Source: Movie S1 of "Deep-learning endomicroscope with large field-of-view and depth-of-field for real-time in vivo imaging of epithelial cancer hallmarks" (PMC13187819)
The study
The authors build PrecisionView, a pen-sized handheld contact microscope with a phase mask and a neural network that reconstructs its images, and test it on targets, animal and human tissue, and the mouths of healthy volunteers.

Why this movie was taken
It records the device in live use on the lip mucosa of a healthy volunteer, stained topically with 0.01% proflavine. It is a screen recording in greyscale: left, the camera window with the raw image and controls; right, the "Real-Time Reconstruction" window with the network output. In the oral imaging, blue light (proflavine fluorescence, for cell nuclei) and green light (label-free reflectance, vessel contrast from haemoglobin absorption) alternate every second; the colour in use is not labelled in the frames shown. The probe is hand-held, kept still about 2 s per site, then moved about 2 mm. Camera rate 15 frames per second; full field 5.2 × 3.9 mm; no scale bar or clock seen.

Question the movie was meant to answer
What can be seen of the surface cells and small vessels of living lip mucosa, in the raw and reconstructed views, during handheld imaging?

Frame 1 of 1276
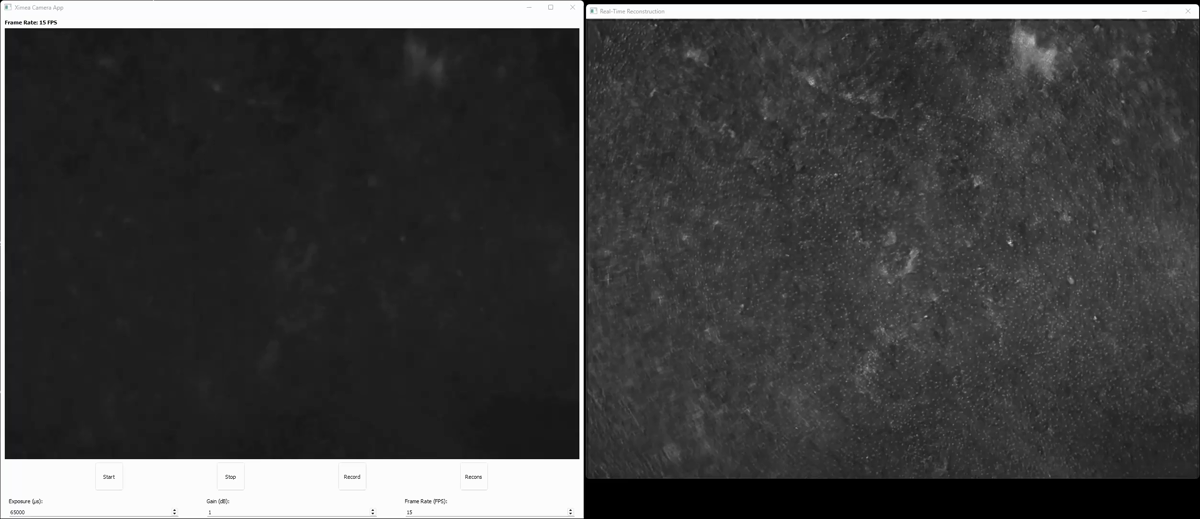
The lip's inner lining is a stratified squamous epithelium, renewed from below: basal cells divide, and their daughters rise, flatten into broad plates and are shed into saliva. Labial mucosa is normally non-keratinized, so even its surface cells keep their nuclei. Beneath lies the lamina propria, whose capillary loops feed an epithelium that has no vessels of its own. Proflavine enters the superficial cells and binds DNA, so blue excitation should show nuclei, while haemoglobin absorbing green light should darken the vessels. The recording tests whether both can be followed in a living mouth; in neoplasia, nuclei enlarge and crowd and vessels become abnormal.

Here the epithelium shows its nuclei as small, separate bright dots, so this is almost certainly the proflavine view. They are fairly evenly scattered, roughly 50–70 µm apart if the window spans the full field, as expected of wide, flattened surface cells, and I see no obvious crowded cluster. The irregular bright patches are probably shedding cells, keratin or mucus holding dye. No vessels can be identified. The raw view shows only those patches, faintly; single nuclei emerge in the reconstruction, less clearly toward the left, where streaking makes nuclear shape unreliable.

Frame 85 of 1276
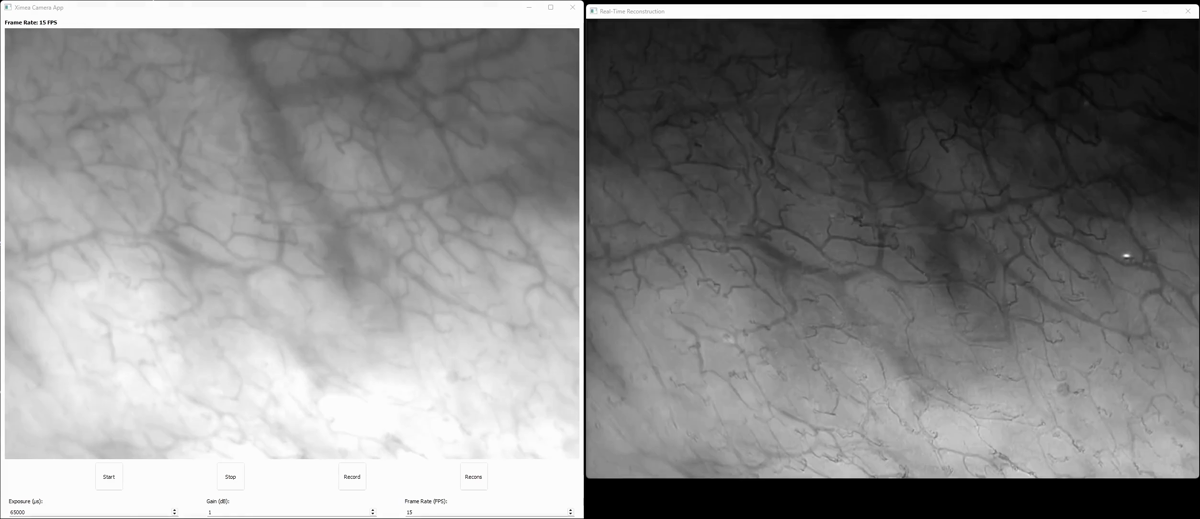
The lip's blood supply now comes into view beneath the epithelium: green light is absorbed by haemoglobin, so the red cells filling each vessel draw it as a dark line. A broad, soft-edged trunk, probably a deeper venule or small vein blurred by scattering, lies beneath a sharper branching network. Its finest twigs end in short kinks and curls, probably capillary loops rising into the connective-tissue papillae that nourish the epithelium. Branches taper in an orderly way, with no obvious disorganised cluster, but flow itself is not resolved.

The network keeps its branching pattern as the views alternate. The vessels and the bright surface patches shift the same way, by roughly 0.7 mm, so the mucosa is sliding under the probe rather than remodelling. This shared movement makes the patches more likely attached to the mucosa than stuck to the lens. The raw view already shows most vessels, unlike single nuclei; reconstruction mainly sharpens the thin twigs.

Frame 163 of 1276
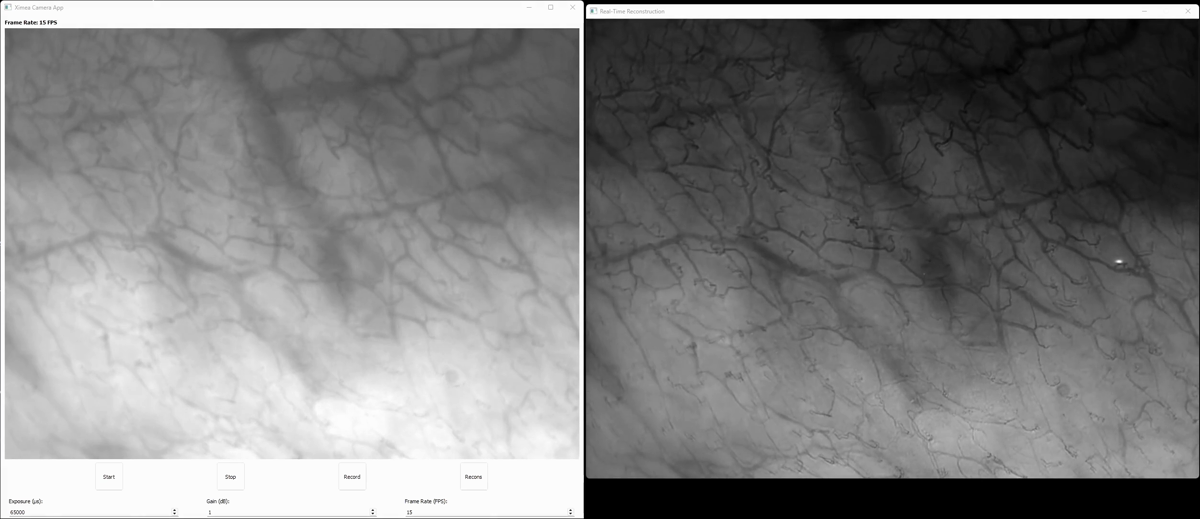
The microcirculation stays filled with red cells, and its layout does not change over roughly 2.6 seconds, counting each lamp period as one second. The same junctions and hooked terminal twigs return after the intervening proflavine view, displaced by less than about 0.1 mm. Contact pressure can squeeze blood out of superficial vessels and blanch mucosa, yet here even the finest twigs remain dark, so the probe is probably pressing lightly enough to leave capillaries perfused or at least blood-filled. The brief fading of vessel contrast in the raw view fits the lamp switching, not blanching, since the network reappears intact.

Between the vessel views, proflavine again reveals fine nuclear dots across the epithelium, with the same larger bright patches in place. Those patches do not trace the vessels, which supports superficial dye-holding material, such as shedding cells or mucus, and argues against leakage from capillaries. Nothing suggests vessel growth, dilation or epithelial remodelling, none of which this short hold would be expected to capture except perhaps dilation.

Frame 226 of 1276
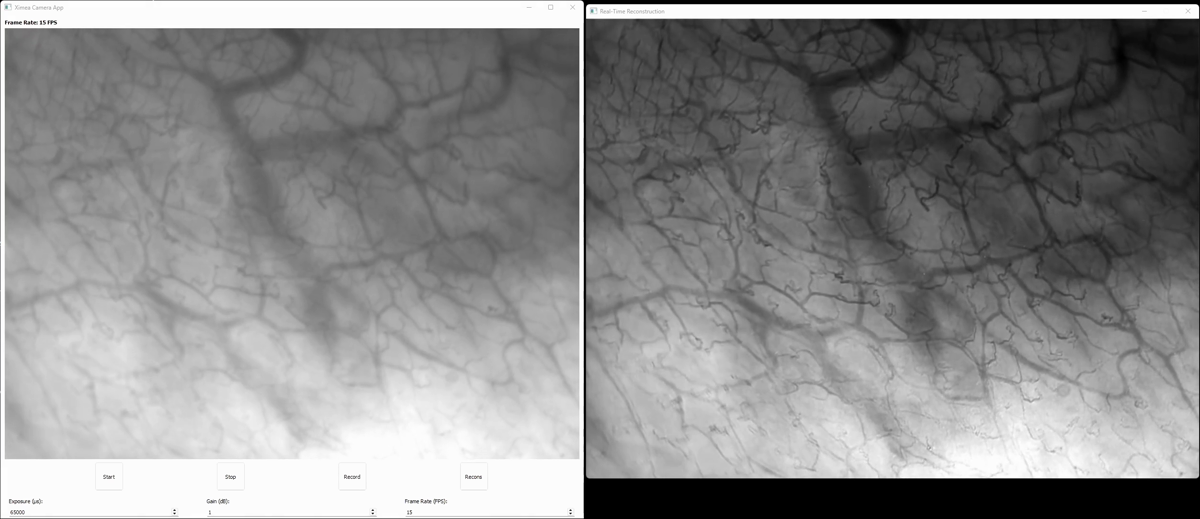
The lip's blood now appears to follow a clearer hierarchy: two broad, blood-filled tributaries join the large trunk, which supports reading it as a collecting venule or small vein, though flow direction is not resolved. The confluence comes into clear view because the mucosa slides about 0.4 mm under the probe, slowing toward the end. The trunk, fine network and hooked twigs move nearly together, so superficial and deeper lamina propria travel as one sheet, with little visible shear.

The broad vessels look darker, but illumination also changed, so I would not call this filling or dilation. The capillary twigs stay dark, so shifting contact still has not emptied them.

In the proflavine interval, the epithelium shows nuclear dots and the same bright patches, which drift the same way as the vessels. This supports their attachment to the mucosa. The dots become streaky in places during the slide, so this probably reflects motion or reconstruction, not elongated nuclei.

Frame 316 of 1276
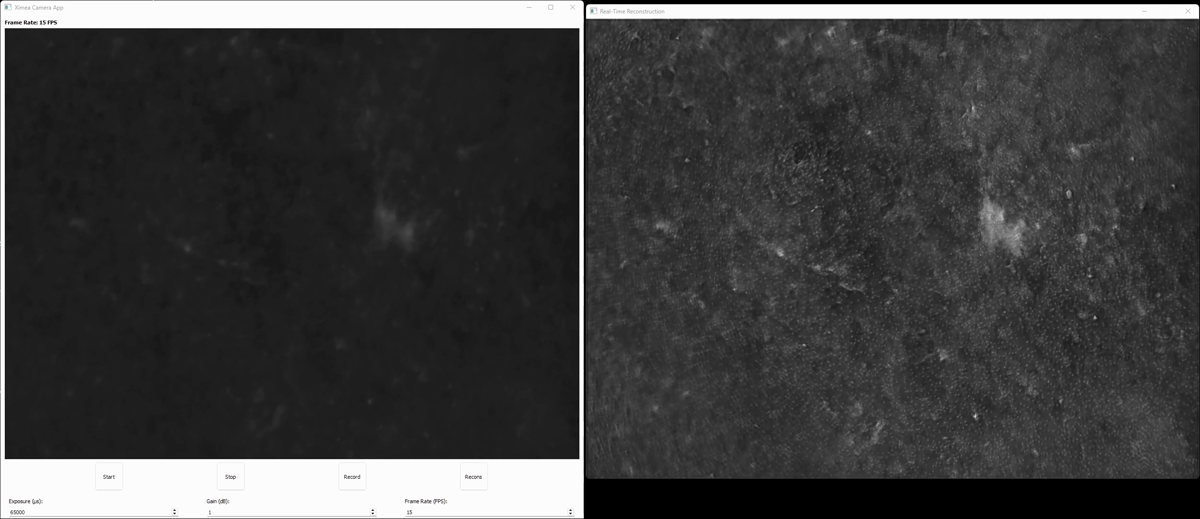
The lip epithelium now lies almost still, and its surface cells show as a regular mosaic, each bright dot probably the proflavine-bound nucleus of one flattened cell. The nuclei stay evenly spaced over wide areas, including where the large vein lies below, so the covering sheet keeps its own regular layout regardless of vessel position. The vein has no clear outline to the eye, as expected if dye stays mostly in superficial cells, but fluorescence averages about a tenth lower over blood-filled vessels. Blood beneath probably absorbs part of the light, as haemoglobin is known to do with green fluorescence in brain (PMC5759369).

The clearer dots after sliding support motion as one cause of the earlier streaks. Streaking persists toward the left, however, so reconstruction or uneven contact probably contributes. The largest bright patch, about 0.4 mm across, spans many cells, which favours a loosened flake or mucus over a single stained cell.

In the intervening vessel view, the vein, its tributaries and the fine twigs returned blood-filled with their layout unchanged. The mucosa moved only a few tenths of a millimetre, with no visible blanching or remodelling.

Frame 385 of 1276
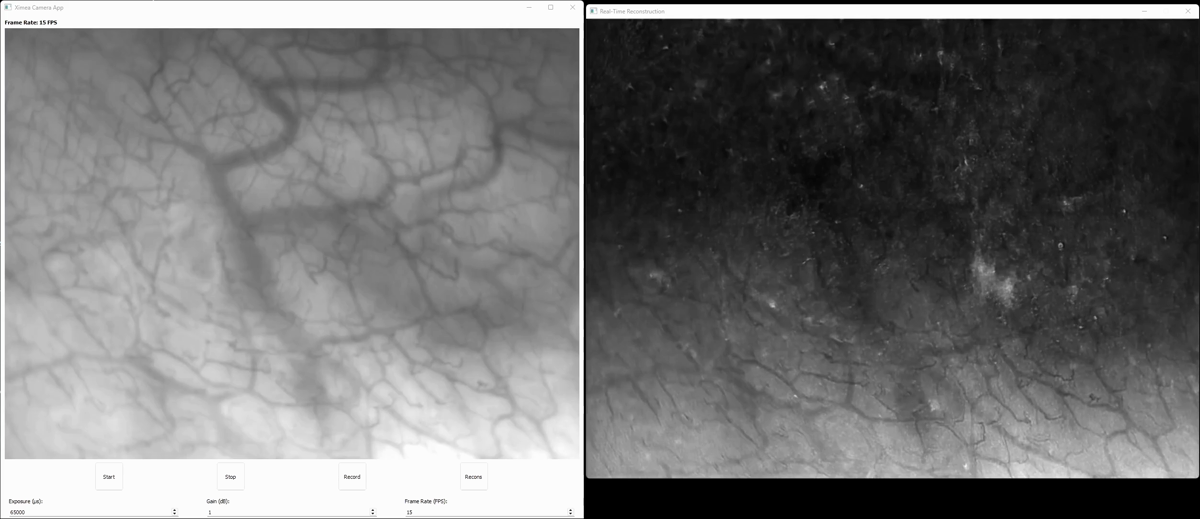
The epithelium and the blood vessels beneath it continue to move as one sheet, because the lip slides slowly under the probe again, by about 0.4–0.5 mm. The vein junction, fine twigs and largest dye-holding patch all shift in the same direction, and the patch keeps its place and outline, so it probably adheres to the surface rather than floating in saliva.

The microcirculation remains blood-filled: the raw view shows the vein, its tributaries and the finer mesh with their layout intact. Sharp, kinked twigs cross or skirt the blurred vein, supporting a superficial capillary bed above a deeper collecting vessel. The vessels missing from the upper reconstruction have not blanched; that image most likely mixes the two illuminations during lamp switching.

In the preceding proflavine interval, the nuclei became less distinct and the texture streakier as sliding resumed, strengthening motion as a cause. I see no dilation or remodelling.

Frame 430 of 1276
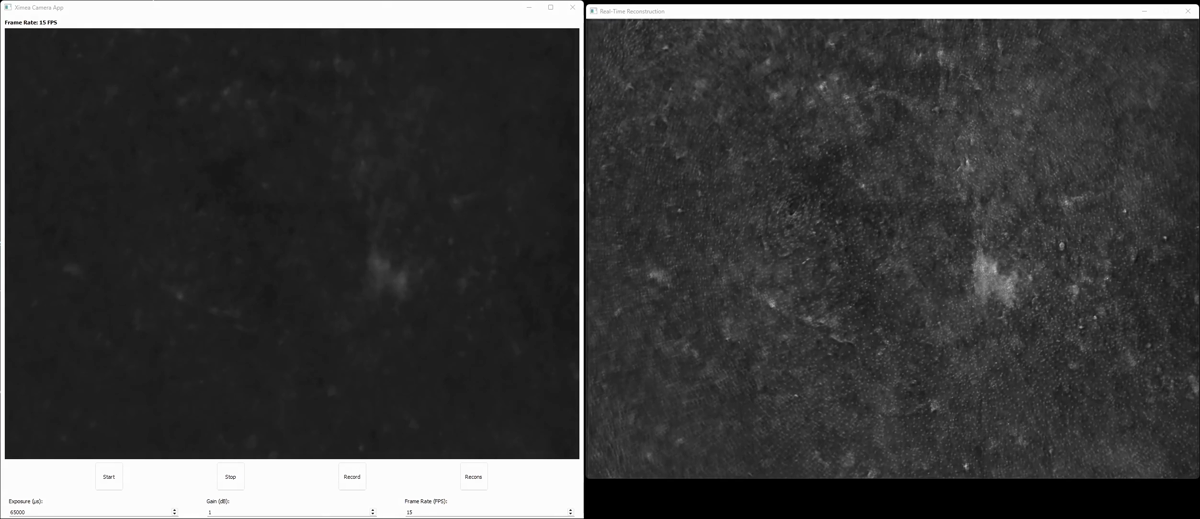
The lip mucosa has come to rest under the probe, with vessels and surface patches displaced by less than about 0.1 mm over 1.5 seconds. A small recoil shows as the slide ends: the vessels slip back by about 0.05 mm, while the surface patches before and after that view differ by only about 0.01 mm. Elastic connective tissue probably relaxes beneath an epithelium held by contact with the probe; a slight tilt of the probe could also contribute. The vein, its tributaries and the kinked twigs reappear in full, still blood-filled, across the part of the field where they were missing. This confirms that lamp switching, not blanching, had hidden them.

The epithelium then shows its nuclei again, most cleanly as separate, evenly spaced dots in the lower central part of the field. Toward the left the texture stays streaky although the tissue is nearly still, so motion cannot be the whole cause there; uneven contact or reconstruction probably contributes, and nuclear shape in that part should not be trusted.

The largest dye-holding patch stands out under proflavine but has no obvious bright counterpart in the haemoglobin view. This fits a thin, translucent film of shed cells or mucus rather than a thick, strongly scattering keratin plaque. I see no dilation or remodelling.

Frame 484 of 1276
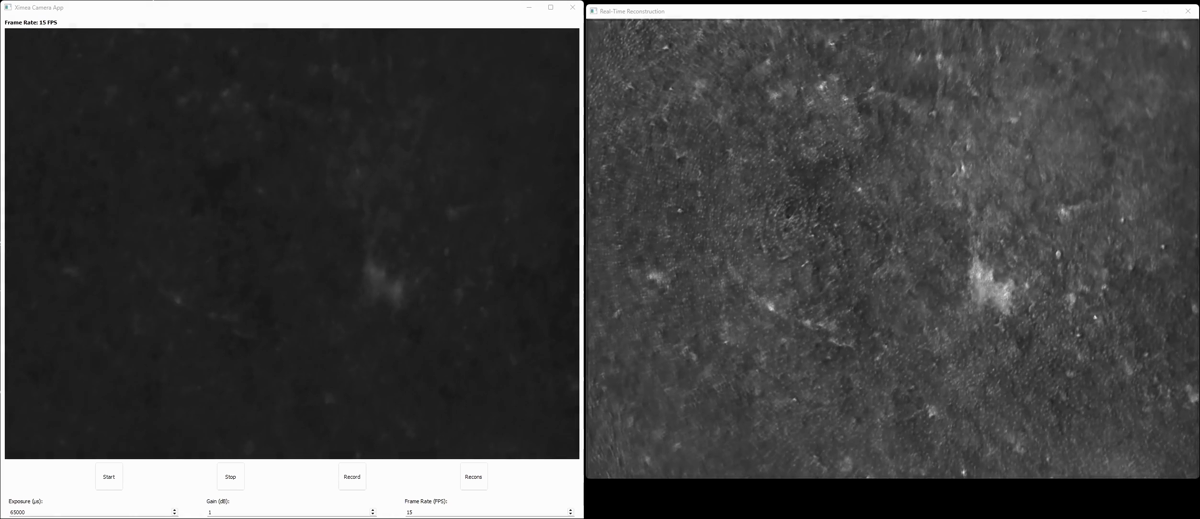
The lip mucosa holds nearly still, and neither its cells nor its vessels visibly change over about 1.8 seconds. The vein, its tributaries and the kinked twigs return blood-filled between two proflavine intervals and keep their layout, so light contact still has not emptied them. The remaining drift is under about 0.1 mm.

As the lamp switches back, the upper field briefly shows faint vessels together with superficial bright patches. This supports the earlier reading that such views mix the two illuminations, and it places dye-holding surface material directly above the vascular bed.

The epithelium then looks brighter in the reconstruction, but the raw fluorescence hardly changes, so display scaling or switching is likelier than new dye uptake. Nuclear dots persist, clearest in the lower field; the elongated texture elsewhere, with so little movement, again points to reconstruction or contact rather than stretched nuclei.

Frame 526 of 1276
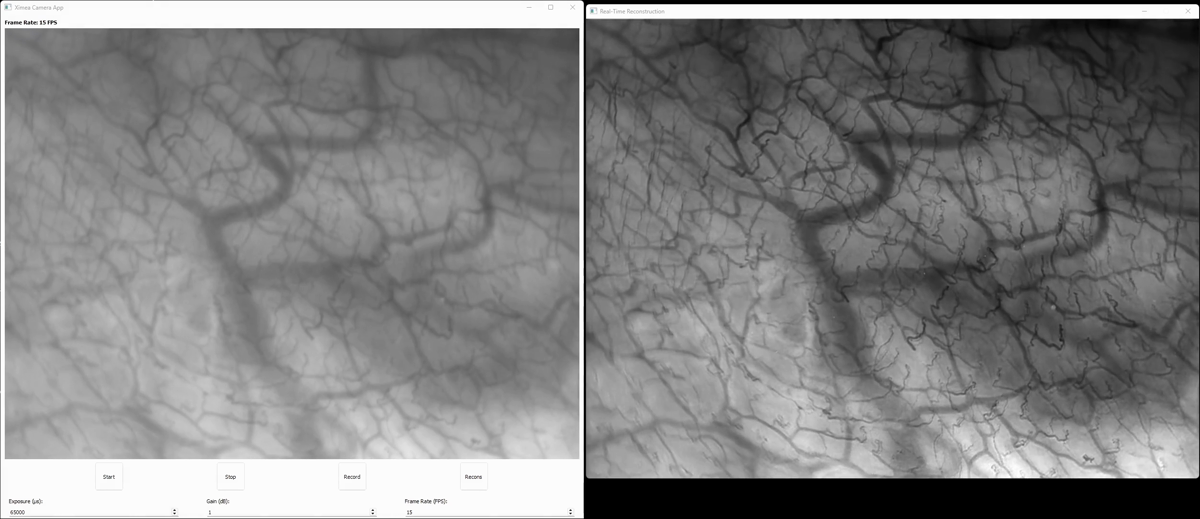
The lip's drainage is now shown most fully. Several blood-filled tributaries converge on the broad trunk, and one curves in a wide arc linking neighbouring branches. If that link is real and not a crossing in projection, the plexus is anastomosed, so blood could reroute when a lip is bent or pressed. The trunk grows softer-edged below the junctions, probably because it dips deeper into scattering connective tissue. Above it, sharp kinked twigs persist; in the lower field some appear as small isolated curls, likely papillary capillary loops seen nearly end-on while their feeding limbs lie out of view.

The mucosa slid about 0.3 mm during the proflavine interval, carrying its surface patches along and blurring the nuclear dots. It moved about 0.1 mm more once the vessels reappeared, slowing as it went. Across roughly 0.7 seconds of vessel view, calibre and branching stay constant. Early dimness in the upper field again fits lamp switching, so there is no evidence of blanching, dilation or refilling.

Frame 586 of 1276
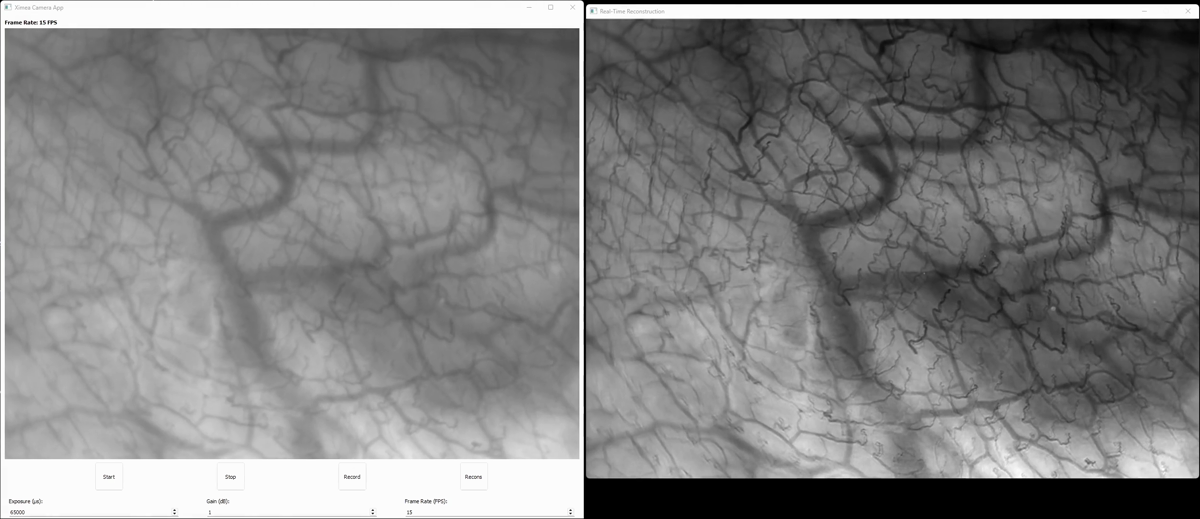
The lip's microcirculation is steady: over about 2 seconds the venous confluence, the arcing link and the kinked capillary twigs stay blood-filled, with no clear change in calibre. The mucosa drifts by well under 0.1 mm, so this is the stillest hold so far. With no sliding, there is also no parallax to show whether the arc truly joins its neighbours or crosses them at another depth.

In the proflavine interval, the dye-holding patches keep their places and outlines, as expected of adherent cells or mucus. A dim area lies near the confluence. Blood probably contributes, because fluorescence averages roughly a tenth lower over blood-filled vessels as a group. This area is darker than that average and does not trace the whole vein, so patchy dye uptake probably adds to it.

The reconstruction still shows vessels after the raw view has turned to fluorescence, and the reverse at the switch back. This delay supports reading the earlier missing vessels as a display effect, not blanching.

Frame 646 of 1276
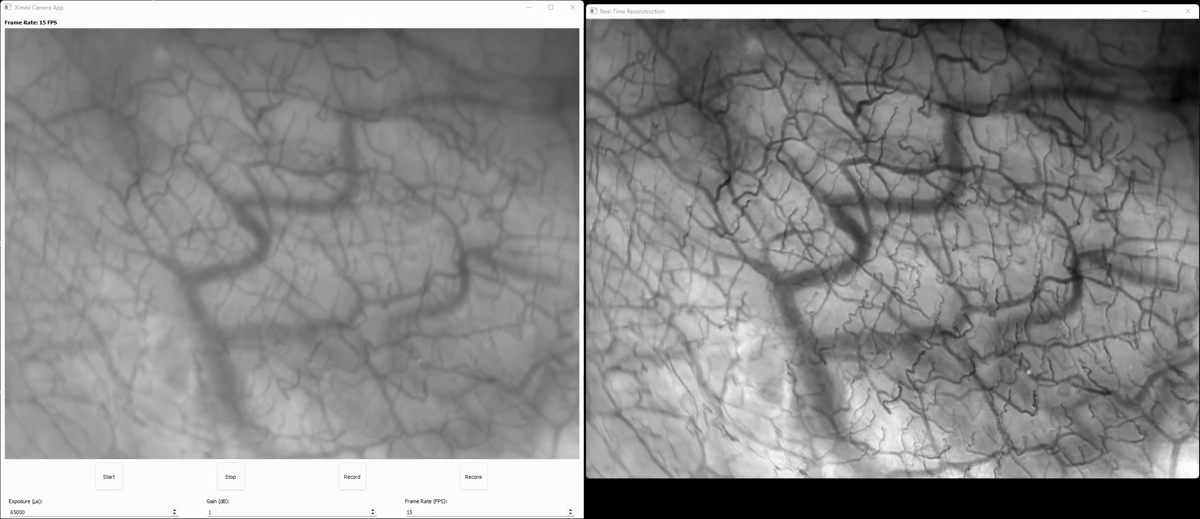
The lip mucosa slides about half a millimetre under the probe and brings more of its drainage into view. The tributary feeding the confluence from above now joins a broad, soft-edged vessel running sideways, probably another deep venule, so this bed looks like a plexus of linked veins rather than one isolated tree. Nearer the left, several branches meet in a diffuse dark hub, possibly where a vessel dips steeply into the connective tissue. The slide begins in the proflavine interval and slows by the end, with vessels moving together and calibre and kinked twigs unchanged.

In that interval the epithelium shows fine, evenly spaced nuclear dots. The dim spot noted earlier stays over the confluence as the tissue moves, so it belongs to the tissue, not the lens. Surface and veins move almost equally here, so the slide cannot tell whether the spot belongs to the surface cells or to the blood below. The shadow beside the lower tributary lightens, but this tributary does not clearly narrow, so changed lighting or contact is likelier than emptying.

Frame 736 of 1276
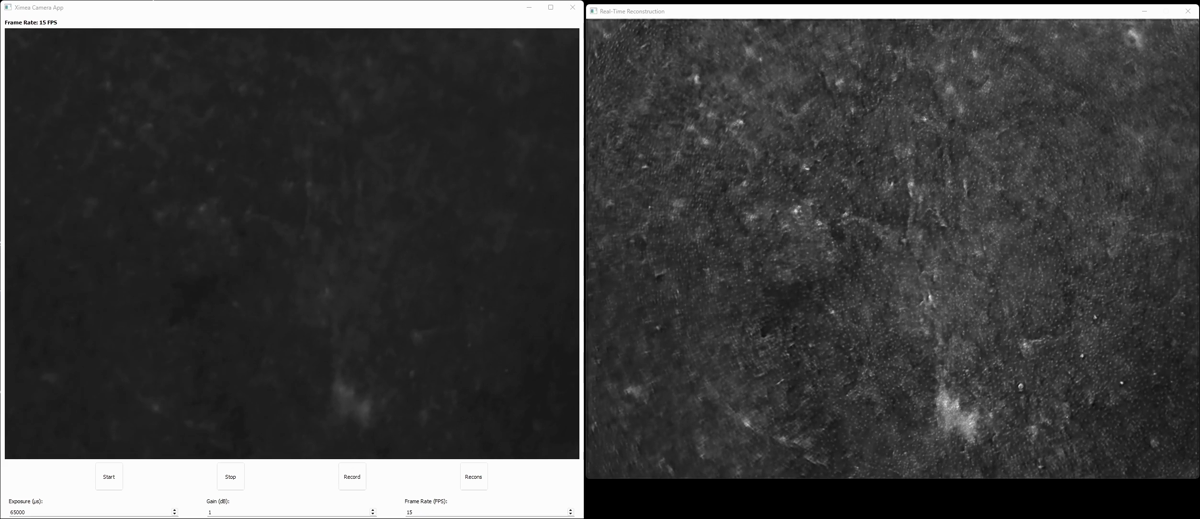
The lip mucosa settles into a long hold: over about three seconds vessels and surface patches drift under about 0.1 mm, and the confluence, linked veins and kinked twigs return still blood-filled after a proflavine interval, with no clear change in calibre.

The dim spot again lies over the confluence in both proflavine intervals, and a second faint one lies near the lower trunk. Blood-filled vessels as a group dim the fluorescence above them by roughly a tenth, so some blood shadow is real. The spot is darker than that average and the trunk beyond it is not clearly dim to the eye, so patchy dye uptake or surface relief probably adds to it.

The epithelium now shows its nuclei as evenly spaced dots, best toward the right and below. A broken line of dye-holding material runs into the largest patch without following the vein's full course, so it probably marks a shallow mucosal crease where dye, mucus or shed cells collect, rather than vessel leakage. Streaking on the left persists despite the stillness, so nuclear shape there remains untrustworthy.

